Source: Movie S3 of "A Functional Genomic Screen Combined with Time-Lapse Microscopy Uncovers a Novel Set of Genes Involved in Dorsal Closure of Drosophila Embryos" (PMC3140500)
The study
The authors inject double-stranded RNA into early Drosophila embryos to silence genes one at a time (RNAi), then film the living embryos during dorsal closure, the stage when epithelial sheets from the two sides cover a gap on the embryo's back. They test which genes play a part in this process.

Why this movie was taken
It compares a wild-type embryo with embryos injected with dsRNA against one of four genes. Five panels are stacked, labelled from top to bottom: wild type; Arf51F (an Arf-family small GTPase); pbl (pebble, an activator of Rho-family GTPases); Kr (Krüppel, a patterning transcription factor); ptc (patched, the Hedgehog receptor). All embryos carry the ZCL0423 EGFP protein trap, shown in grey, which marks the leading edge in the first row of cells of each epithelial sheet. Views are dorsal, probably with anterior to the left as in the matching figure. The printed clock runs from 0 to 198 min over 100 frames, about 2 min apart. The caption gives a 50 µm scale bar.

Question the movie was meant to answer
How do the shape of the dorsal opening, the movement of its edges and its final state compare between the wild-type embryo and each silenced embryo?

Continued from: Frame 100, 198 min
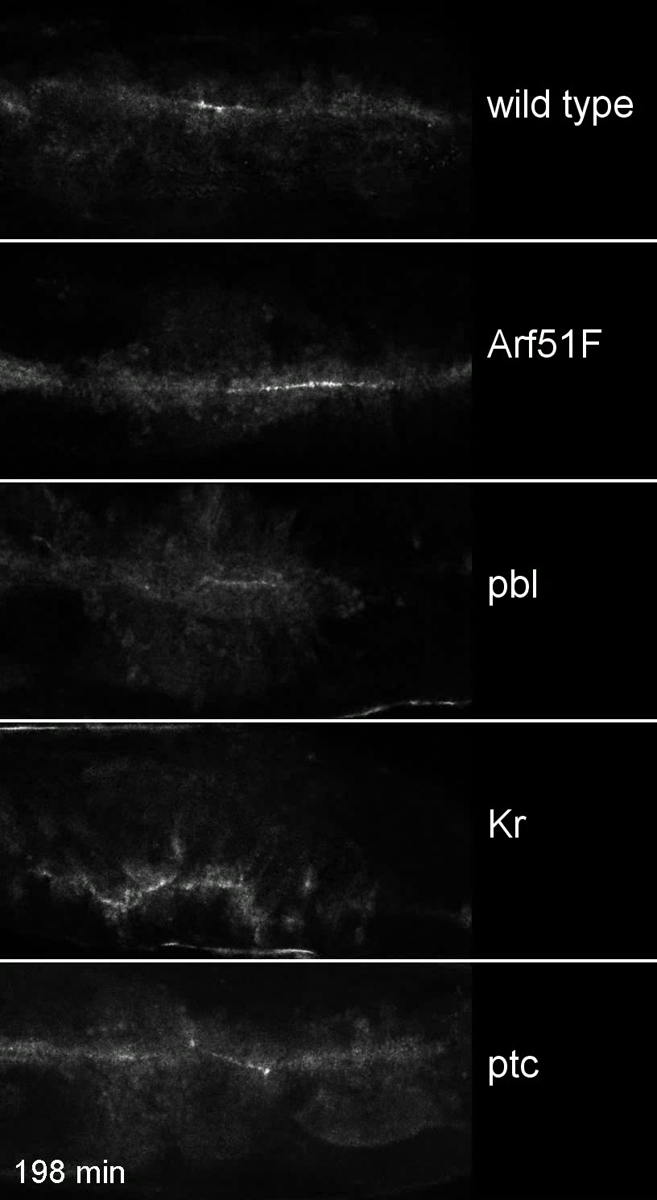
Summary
During dorsal closure, lateral epidermis covers the amnioserosa. From other work, amnioserosa contraction and an actomyosin cable pull the flanks inward, while protrusions zip opposing cells together at the canthi. All five embryos begin open. In wild type, narrowing outpaces shortening until about 106 min; zippering and flank movement then contribute equally, and the gap closes at about 178 min. Kr, whose opening starts at less than half the wild-type area, closes first, at about 146–148 min. ptc starts slightly smaller than wild type and closes at about 158 min. The pbl opening starts as wide as wild type but rounder, shrinks fastest until about 88 min without leaving a marked seam, and shows no gap after about 164 min. Arf51F flanks narrow at least as fast as wild type, but the opening shortens slowly and closes at about 194–196 min. ZCL0423 fades along older seams, suggesting that joined cells dismantle or redistribute their leading-edge machinery.

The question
The movie answers this partly. Shape and movement differ clearly. Wild type forms a symmetric lens (106 min) and a nearly straight seam. Arf51F becomes a long cigar, closes mostly from the anterior canthus, and ends late but straight (106, 154, 198 min). The pbl edge is gapped and its opening stays round, drawn in from all sides; its patchy final line leaves fusion unproven (52, 154, 198 min). Kr closes unevenly beside folded epidermis into a bent seam (52–154 min). ptc also becomes long and narrow, bends, and joins with an offset that grows (106, 154, 198 min). No clear opening remains anywhere, so none shows lasting failure. With one embryo per condition, unequal starting shapes and one wild-type flank seen nearly edge-on at first, rates and causes remain uncertain.

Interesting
1. At 128 min the Arf51F opening is over six times as long as wide, against three in wild type, and keeps 60% of its starting length against about 40%. In other work, blocking zippering gives cigar-shaped openings (PMC6027880), and the Arf-GEF Steppke is needed for leading-edge protrusions (PMC7665897), so silencing may weaken protrusions. ptc is almost as elongated but shortens as much as wild type, so shape alone does not prove slow zippering. Confidence is moderate. Test: film actin and E-cadherin at the canthi in stage-matched embryos, with mutants and rescue.

2. The ptc offset grows about threefold between 154 and 198 min. Opposing segments may have mismatched, then been sheared by neighbouring epidermis. Confidence is high for the growth, low for its cause. Test: label segments with an engrailed reporter and track cells across the seam, then cut nearby epidermis with a laser.

3. The pbl opening shrinks fast with interrupted ZCL0423 and no clear seam until about 128 min. A pbl mutant in the same study also has a broken edge and closes to a puckered point, and other pbl mutants there have enlarged epidermal cells and still extend filopodia. Amnioserosa pull may do most of the work, or myosin may span the gaps. Confidence is moderate that continuous marker is unnecessary, low on mechanism. Test: image myosin and membranes, and measure recoil after laser cuts in edge and amnioserosa.

